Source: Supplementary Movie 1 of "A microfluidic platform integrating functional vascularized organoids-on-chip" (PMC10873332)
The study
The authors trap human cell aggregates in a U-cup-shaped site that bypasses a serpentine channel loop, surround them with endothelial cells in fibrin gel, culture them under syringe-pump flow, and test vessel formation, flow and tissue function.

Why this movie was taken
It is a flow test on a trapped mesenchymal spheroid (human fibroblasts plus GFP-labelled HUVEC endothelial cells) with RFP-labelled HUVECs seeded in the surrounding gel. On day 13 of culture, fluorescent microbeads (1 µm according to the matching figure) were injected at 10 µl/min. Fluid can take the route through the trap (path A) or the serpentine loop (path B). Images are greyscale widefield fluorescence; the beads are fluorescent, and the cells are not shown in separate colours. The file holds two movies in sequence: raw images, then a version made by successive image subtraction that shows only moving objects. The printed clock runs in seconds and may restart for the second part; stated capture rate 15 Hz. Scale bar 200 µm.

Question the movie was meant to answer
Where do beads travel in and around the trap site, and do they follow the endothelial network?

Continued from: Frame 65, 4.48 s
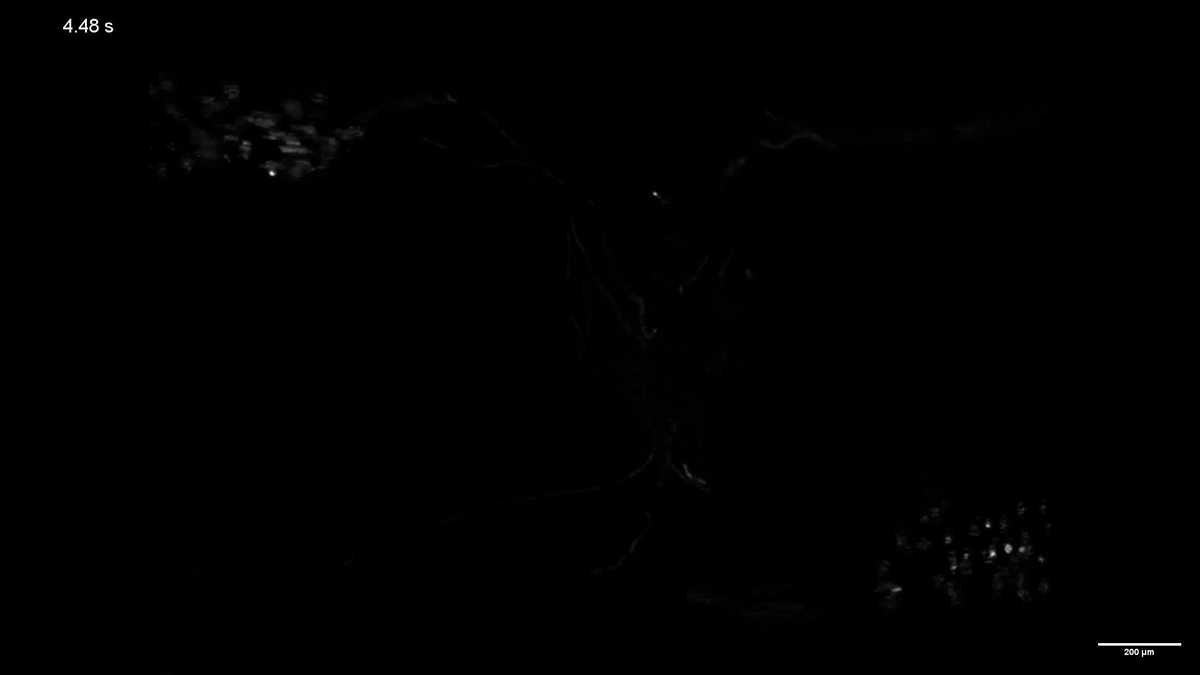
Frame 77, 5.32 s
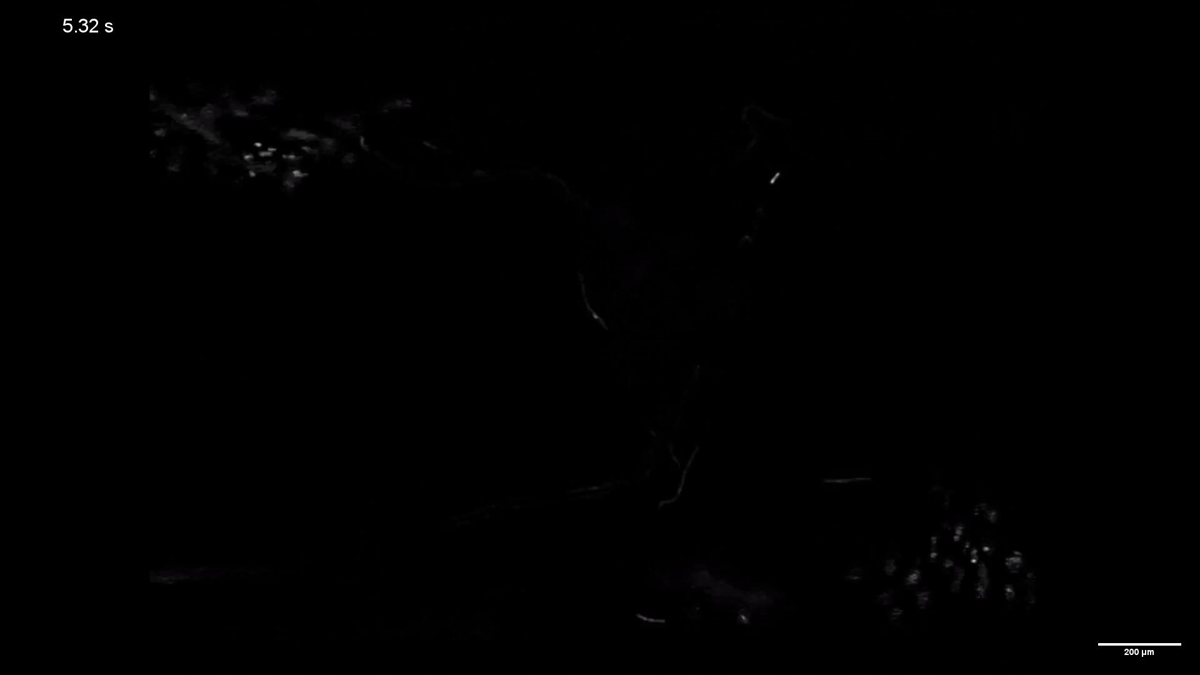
At least three parallel entrances now feed the near shoulder from the upper swarm: the outer arc, a short slanting conduit across the dark island, and an inner arc. Beads reuse the slanting segment throughout this interval, so it is a standing passage. At 4.76 s, bead streaks converge at the swarm's edge where the inner arc begins, like flow drawn into a narrow opening.

By 5.18 s, beads mark an almost unbroken course from shoulder to flank, neck and the outlet branch leading away from the lower swarm. Core traffic comes in bursts: hooked tracks at 4.76 to 4.90 s, winding ones toward the far flank at 5.04 s, little at 5.32 s, when dashes link the far shoulder to that flank.

Between neck and lower swarm, what appears to be one bead gives a direction. At 4.69 s it turns a sharp corner beside the neck, at 4.76 s it runs on toward the far wall of the lower channel, at 4.83 s it reaches a lower corner, and at 4.90 s it has turned back beneath the neck, away from the swarm, after nearly 0.5 mm. Other beads reuse these straight segments and corners, as in a polygonal vessel mesh, so fluid leaving the neck on this side probably loops round to the same outlet as the rest.

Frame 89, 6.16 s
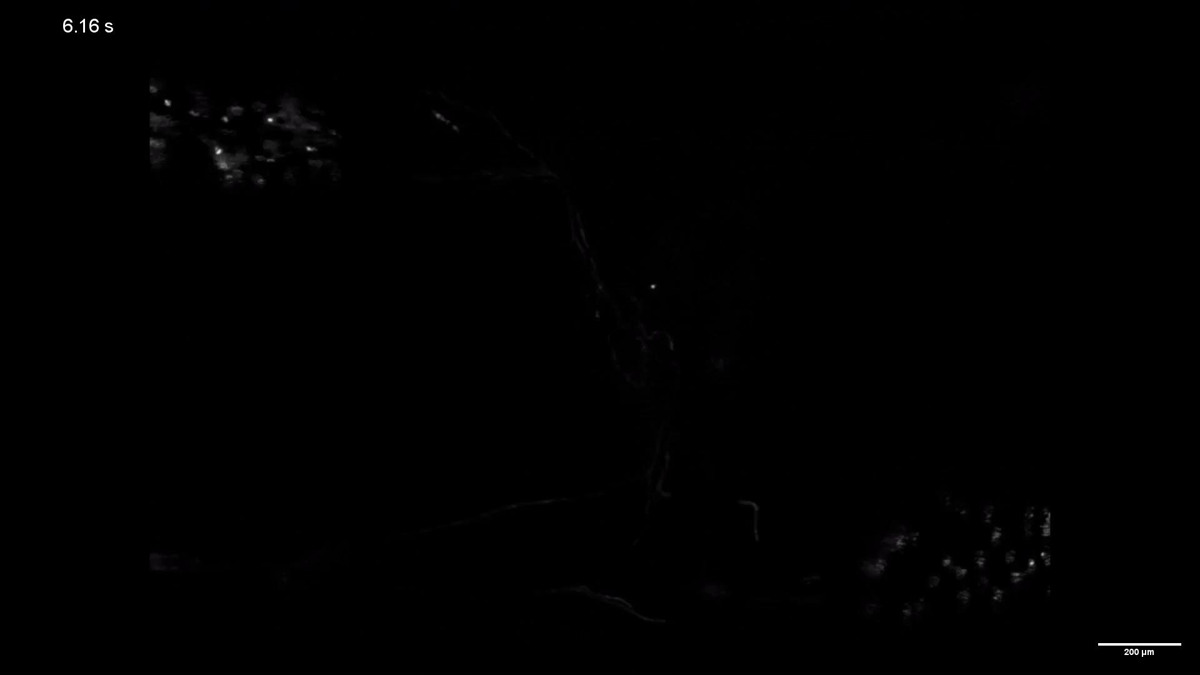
Fluid crosses the tissue by a route that splits and rejoins, then leaves by alternative outlets. At 5.74 s beads mark a nearly unbroken path from the upper swarm over the outer arc and down the near flank, where two parallel tracks part and merge again before the neck curves into the lower channel. By 6.16 s beads again follow that flank but loop inward at mid-cup, one limb bending sharply before both run to the neck and a higher outlet branch. Closely spaced, rejoining paths favour anastomosed vessels over one wall gap, though the lining is still not shown.

Core traffic appears slower: many of its tracks are short and some beads look like compact spots, whereas flank tracks run longer. Motion in depth could also shorten them.

Between neck and lower swarm, tracks are S-shaped at 5.88 s and right-angled at 6.16 s. They fall on the same corners the bead rounded at 4.69 to 4.90 s, so this mesh keeps its shape and its branches are reused, as expected of fixed vessels.

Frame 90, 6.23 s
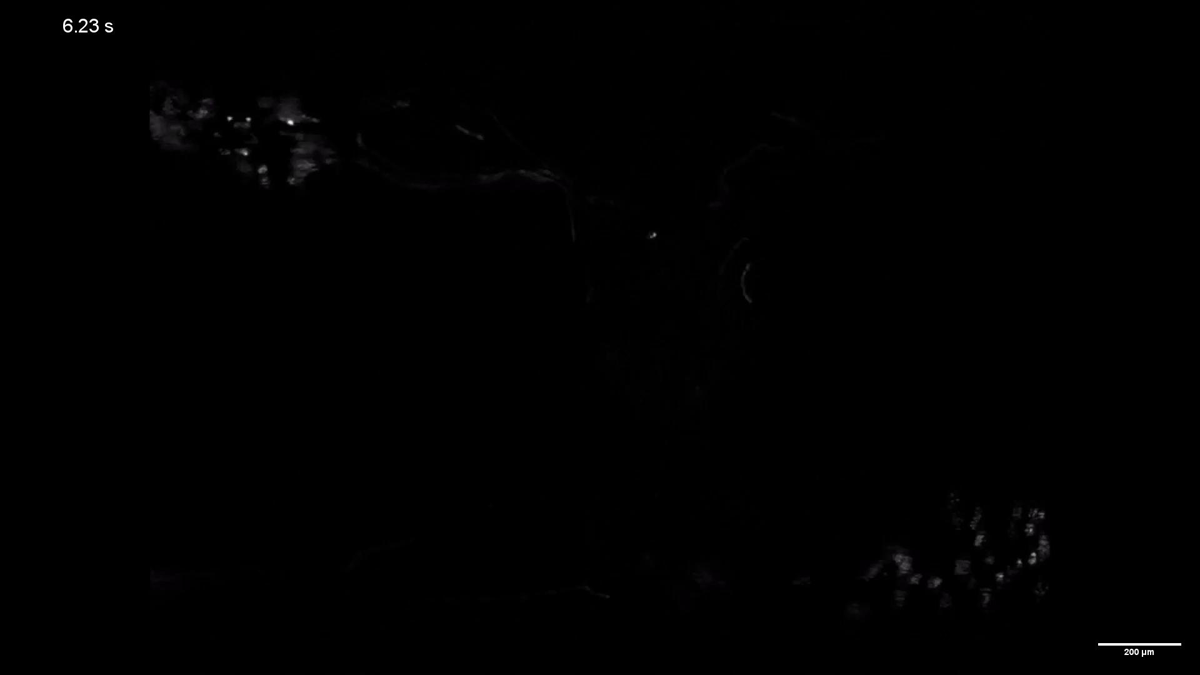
Fluid clears the slanting conduit across the dark island within about one frame, so this narrow route carries fast flow. Beads draw streaks about 65 to 80 µm long there, and where frames are closely spaced the segment is empty in the next one. The streaks at 6.16 and 6.23 s, the second lying nearer the shoulder, are therefore probably two beads, and their offset gives neither speed nor direction. If one bead draws each streak, speed is at least about 1 mm/s, so nothing here marks the passage as a slow side branch. Flow toward the tissue is likely because it starts at the advancing upper swarm.

Beads also trace the inner arc from the swarm's edge to the near shoulder and down into the cup, while the lower flank and neck have emptied, again consistent with sparse beads. A winding track reappears at the far shoulder, with curved tracks on that flank. The compact core spot is replaced by one about 120 µm nearer the mouth; a single bead moving that fast should streak, so these are probably two different beads, not reverse flow.

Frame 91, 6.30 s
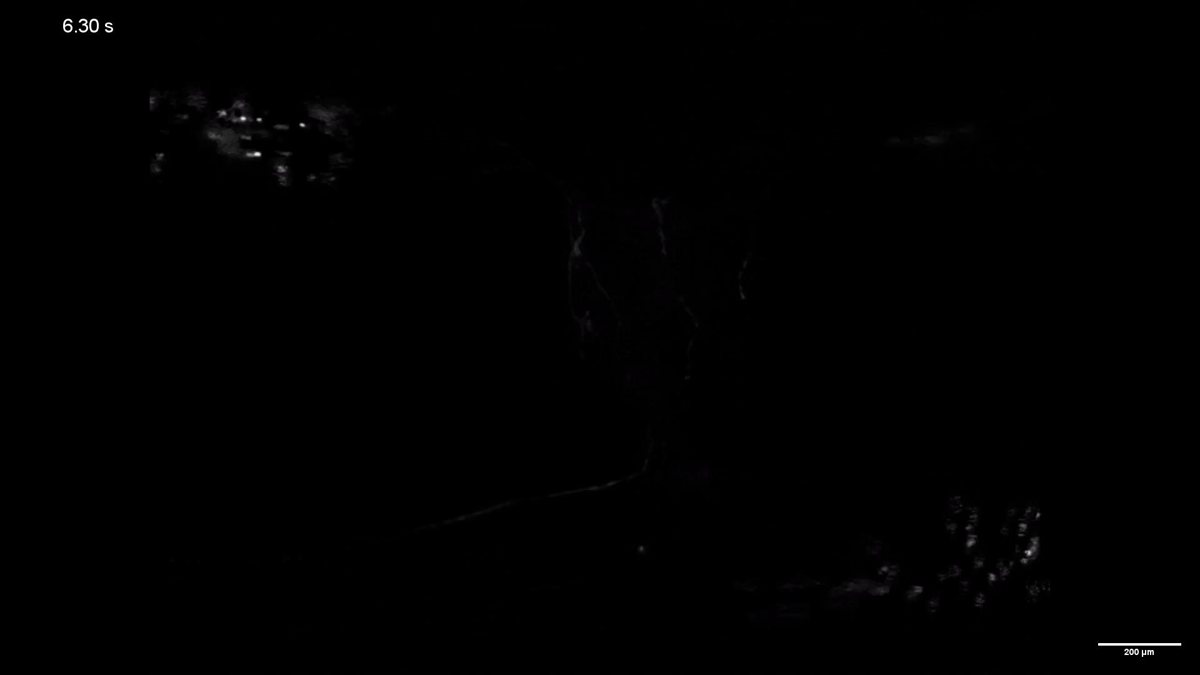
Beads are moving down the near flank into a branch point, which gives a probable direction within the tissue. At 6.23 s they traced the inner arc and stopped a little below the shoulder; now the arc is nearly empty and tracks resume around there, splitting into an outer limb along the cup and an inner limb toward the core. If these are the same beads, they covered some 200 µm in 0.07 s, about 3 mm/s. Two limbs need at least two beads.

The core carries an interrupted, angled course from the mouth toward the neck, about 400 µm long, so core flow also includes long tracks and is not uniformly slow. The neck continues into the outlet leading away from the lower swarm, consistent with core and flank sharing drainage.

Upper-swarm beads advanced about 30 to 45 µm, or 0.4 to 0.65 mm/s, and lower-swarm beads about 20 µm, both toward the tissue. Speeds on the near flank are thus probably several times higher, as expected where a wide stream narrows. A vessel lining remains unproven.

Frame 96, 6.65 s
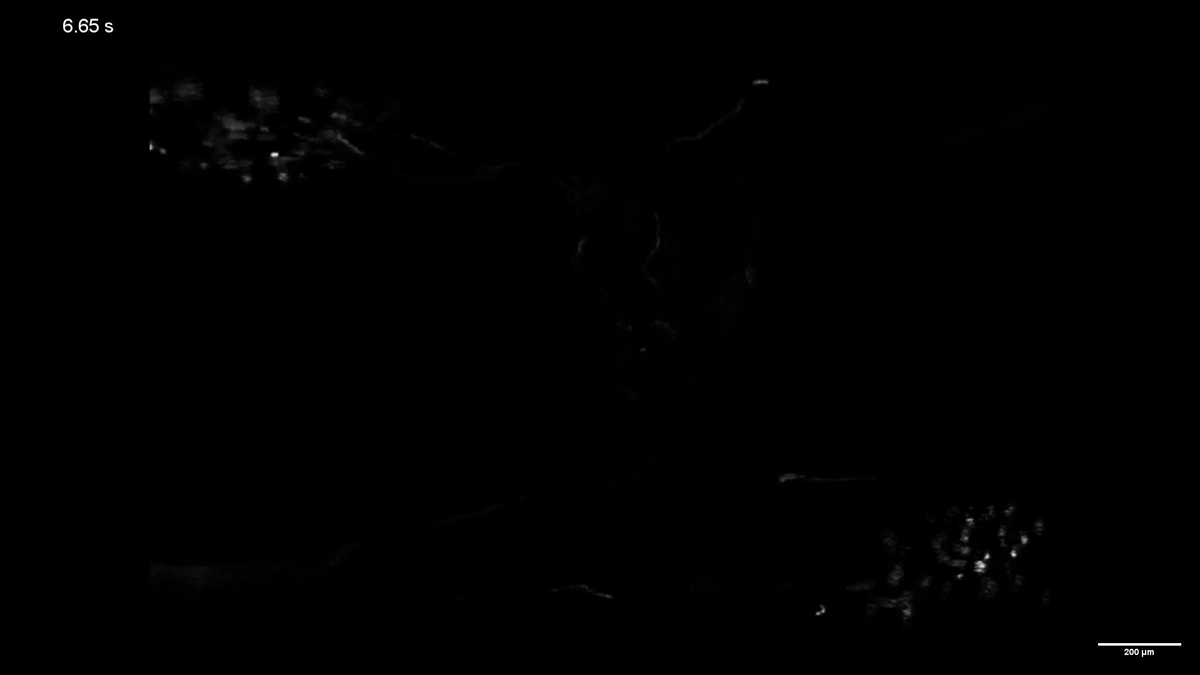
Fluid appears to pass through the tissue and leave by outlets pointing away from the lower swarm. Beads light up parts of one route in a plausible order: the inner limb at 6.30 s, the lower cup at 6.37 s, the neck and a curved outlet at 6.44 s, and farther along the lower channel at 6.51 s. A second outlet already carried beads at 6.30 s, so separate beads could mimic this sequence, and no single bead is followed. Upstream, beads on the inner arc at 6.37 s are succeeded by tracks over the shoulder and down the near flank.

Lower-swarm beads keep moving toward the tissue, at about 0.3 mm/s, so returning loop fluid probably joins the same drainage below the neck. At 6.58 s two outlet branches share the neck. Farther away they approach a broad, blurred band of beads, probably where narrow paths empty into more open channel.

By 6.65 s a winding track links the channel beyond the far shoulder with the mouth, just above another entering the core, supporting a central connection. Its direction and an endothelial lining remain unresolved.

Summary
The trapped tissue lies between two perfused channels, and pressure drives fluid through narrow, branching routes in and around it. In the raw part (0.00–3.36 s), beads repeatedly followed curved paths over the near shoulder, along the flank and below the neck, while bright clumps in the cup and some thin strands at its mouth and below its neck stayed fixed. Beads in both swarms moved toward the tissue throughout, at about 0.6–0.8 mm/s in the upper channel and 0.3–0.4 mm/s in the lower.

The second part (3.43–6.65 s) is the same recording replayed with the static signal removed, so it adds contrast, not time or replication. It shows parallel entrances, fast flank routes, winding core tracks (4.27, 4.48 s) and forked outlets. Near-continuous courses at 4.34, 5.18 and 5.74 s support through-flow from cup to neck. Frames appear to have been skipped, so some steps span twice the usual interval and step-to-step speeds are approximate. Branches switched use within frames, probably because beads were sparse.

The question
The movie answers the question largely. Beads travel from the upper swarm over the near shoulder (3.99, 6.23 s), down the flank and through or over the core (4.34, 4.48, 6.16 s), enter along the far wall (3.43–3.50 s), and leave by forked paths at the neck (4.41, 6.58 s). One bead appears to round a polygonal mesh beside the neck and turn back toward the outlet (4.69–4.90 s). Passage through the trap (path A) is therefore well supported, although no bead is followed all the way across here. The lower swarm, moving toward the tissue, is probably return flow from the loop (path B); the split cannot be measured.

Branching, rejoining paths fit an endothelial network, and bead routes at the mouth and in the cup tend to lie along fixed strands, but these are not identified as endothelial in greyscale. The companion Movie 3, a higher-magnification view of a mesenchymal spheroid with GFP-HUVEC visible, follows a single larger bead from the near shoulder across the cup to its lower end, mostly along labelled strands. That strengthens the vessel reading without proving a lining for every route here.

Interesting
First, flank tracks often look longer than core tracks. Flanks may act as low-resistance shunts that leave the core less perfused. Confidence is low to moderate, because motion in depth shortens tracks and some core tracks are long. Fast confocal bead tracking with a dye-clearance map would test it.

Second, narrow routes may carry beads at about 3–5 mm/s, against about 0.7 mm/s upstream. If so, endothelial cells in different branches feel very different shear; elsewhere, such differences are proposed to make low-flow branches regress (PMC4798962). Confidence is low, since several beads can merge into one streak. Higher frame rates, lumen diameters and KLF2 staining at several flow rates would help.

Third, fixed bright spots sit beside active paths, and compact spots come and go in the core. They could mark lodged beads, bright cells or slow segments. The fixed signal is certain, its identity is not. Separate-colour beads, pre-injection images and VE-cadherin staining would distinguish these.

